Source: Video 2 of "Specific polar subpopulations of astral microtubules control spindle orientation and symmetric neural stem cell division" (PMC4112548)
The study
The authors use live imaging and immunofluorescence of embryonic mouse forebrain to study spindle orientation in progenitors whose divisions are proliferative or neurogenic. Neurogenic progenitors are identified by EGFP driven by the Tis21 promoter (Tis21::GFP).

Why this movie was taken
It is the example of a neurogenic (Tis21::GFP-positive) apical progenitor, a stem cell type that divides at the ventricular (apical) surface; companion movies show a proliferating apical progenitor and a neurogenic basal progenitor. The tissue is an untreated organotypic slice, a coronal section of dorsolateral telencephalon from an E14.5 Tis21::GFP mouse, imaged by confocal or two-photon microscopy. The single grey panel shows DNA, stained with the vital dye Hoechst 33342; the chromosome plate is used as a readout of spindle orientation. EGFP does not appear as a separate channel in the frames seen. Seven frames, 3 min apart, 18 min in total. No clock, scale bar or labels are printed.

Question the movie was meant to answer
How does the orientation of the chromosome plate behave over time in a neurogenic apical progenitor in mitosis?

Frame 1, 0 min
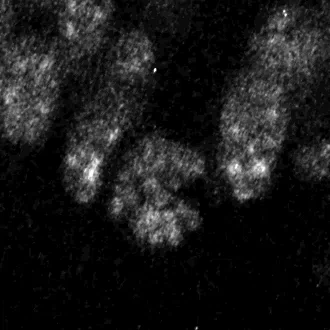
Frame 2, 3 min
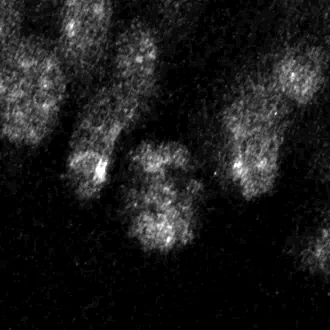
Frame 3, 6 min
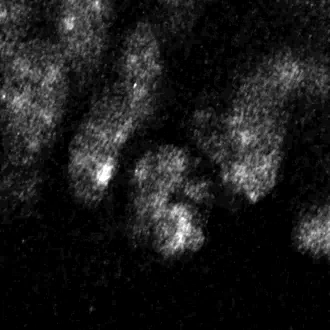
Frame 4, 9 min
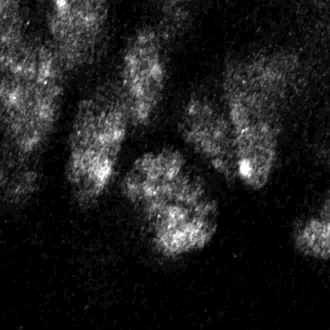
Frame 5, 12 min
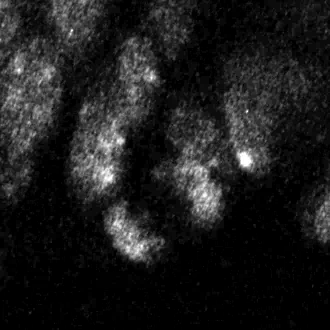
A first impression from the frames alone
The chromatin turns in one direction, by about 30°, right up to anaphase, and the split is oblique, with no settled plate seen beforehand. Frames: the long axis of the DNA mass goes from about 4° to 15° to 26° between 3 and 9 min, and the separation at 12 min implies about 33°. The nearest interphase nucleus turned by only about 2° from 3 to 9 min. Known: apical progenitors mostly divide with the spindle nearly parallel to the ventricular surface, so a spindle usually corrects toward that angle or holds it. Inference: this spindle turns away from it and enters anaphase without a visible holding phase, as if the orienting forces were weak or biased to one side. The mass was never a thin edge-on plate, so congression or a change of section may explain part of the swing.

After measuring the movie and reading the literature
Dividing brain stem cell tilts before splitting
In this one neuron-producing stem cell the chromosome mass turns about 30 degrees one way in the nine minutes before it splits obliquely, a tilt the paper itself draws in Figure 1B and counts in 20 such cells, while the one-way character was not matched in the four other apical cells measured.

What cannot be settled comes first. The movie shows DNA only, in one plane, every 3 min. Whether the spindle poles turned with the DNA, and what pushed them, is untested. And one opened control goes against a cell-type reading: a proliferating progenitor (Video 10) swung 26-34 degrees, as far as this neurogenic one, before swinging back.

A cortical stem cell dividing at the ventricular surface usually keeps its chromosome plate upright. In this one cell the DNA mass leans from 3-4 degrees at 3 min to 13-16 at 6 min and 25-27 at 9 min; at 12 min the chromatids part on a line implying a plate at about 35 degrees (the two sets average 30). Speckle contributes under one degree; the left neighbour's angle wanders by up to 5; the field mainly shifts. So the observation holds in 1 of 1 cell. The mass is broad, aspect ratio about 2 against over 3 in Video 1, and very high thresholds give scattered angles, so congression or sectioning may add several degrees. The oblique endpoint is firmer, because separating chromatids report it directly.

The one-way character does not repeat. In none of four other apical cells did the angle move in a single direction: the other neurogenic cell read +6, -5, +6, +14 (Video 6); proliferating cells read 0, -3, 8, 11 (Video 1), wobbled to 5 (Video 4), or reversed (Video 10). Two metaphase steps agree in sign by chance half the time.

The paper already contains the finding. Figure 1B is this cell with the tilt drawn on it. The text says plates in most progenitors change angle until anaphase, apparently at random, with total amplitude 30.7 degrees in neurogenic and 15.7 in proliferating apical progenitors, 20 cells each. This cell, at 27-32, is average. The group difference belongs to those counts; my five apical cells do not show it reliably. The reader's premise that a spindle should correct or hold is not what these authors report.

'Weak orienting forces' agrees with their fixed-tissue counts of fewer apical and basal astral microtubules and lower basal LGN and their model, but was not tested in this cell. 'Biased to one side' has no support.

A minor labelling mismatch: the -6 min panel looks like movie frame 2, nine minutes before the anaphase frame. Beyond this, nothing is left as new: real, ordinary, and already published from this same movie.

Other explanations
(1) Congression or shape change adds more than 10 deg to the apparent turn: about 35% (may coexist with the main explanation). For: horseshoe at frame 1, broad mass at frames 2-4. Against: the final axis is set by chromatid separation, independent of outline. (2) Main cause is a changing section through a plate tilted in depth or turned about the apico-basal axis: about 20%. For: broad outline, sections 2.5 um apart, daughter separation falls from 87 to 61 px afterwards, suggesting out-of-plane movement. Against: oblique anaphase in the same plane; authors say angles were checked along the 3D stack. Not testable in the movie. (3) Slice drift or rotation: under 5%; mainly translation, left neighbour 5 deg or less. (4) Directed active turn: about 3%; not separable from a random walk with one cell, and other cells reverse.

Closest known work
Nearest: PMC4112548 (source, opened): same cell, same tilt, with population statistics; nothing of substance is left as new. PMC12179144 (passages opened): human organoid radial glia, Hedgehog activation increases spindle rotation and division angle; fewer, shorter astral microtubules; same kind, different system and with perturbation. PMC2398773 (passages opened): live Tis21 progenitors, cleavage orientation of AP versus BP, no metaphase turning in the passages read. PMC4958339 (passages opened): fly wing disc spindle angles vary before becoming oriented, and anaphase is planar; contrast case. PMC4058081: opened, no matching passage. Haydar 2003, Chenn and McConnell 1995: cited in the source for dynamic deviations, not found by search, not opened.

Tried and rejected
Drift, repeats, saturation, low-to-middle threshold choice and speckle rejected as the cause. High thresholds rejected because they lose the mass; their disagreeing values are listed above. Right neighbour rejected as control. The idea that the swing separates neurogenic from proliferating cells one by one was rejected by Video 10. My earlier Video 6 summary left out its first frame (+6 deg), which makes it non-monotonic; corrected here. Could not be run: poles, 3D plate, finer time sampling. Searches 16, 17, 21-24, 29, 37 found no separate report of one-way pre-anaphase turning in cortical progenitors; abstracts only, so weak evidence of absence.

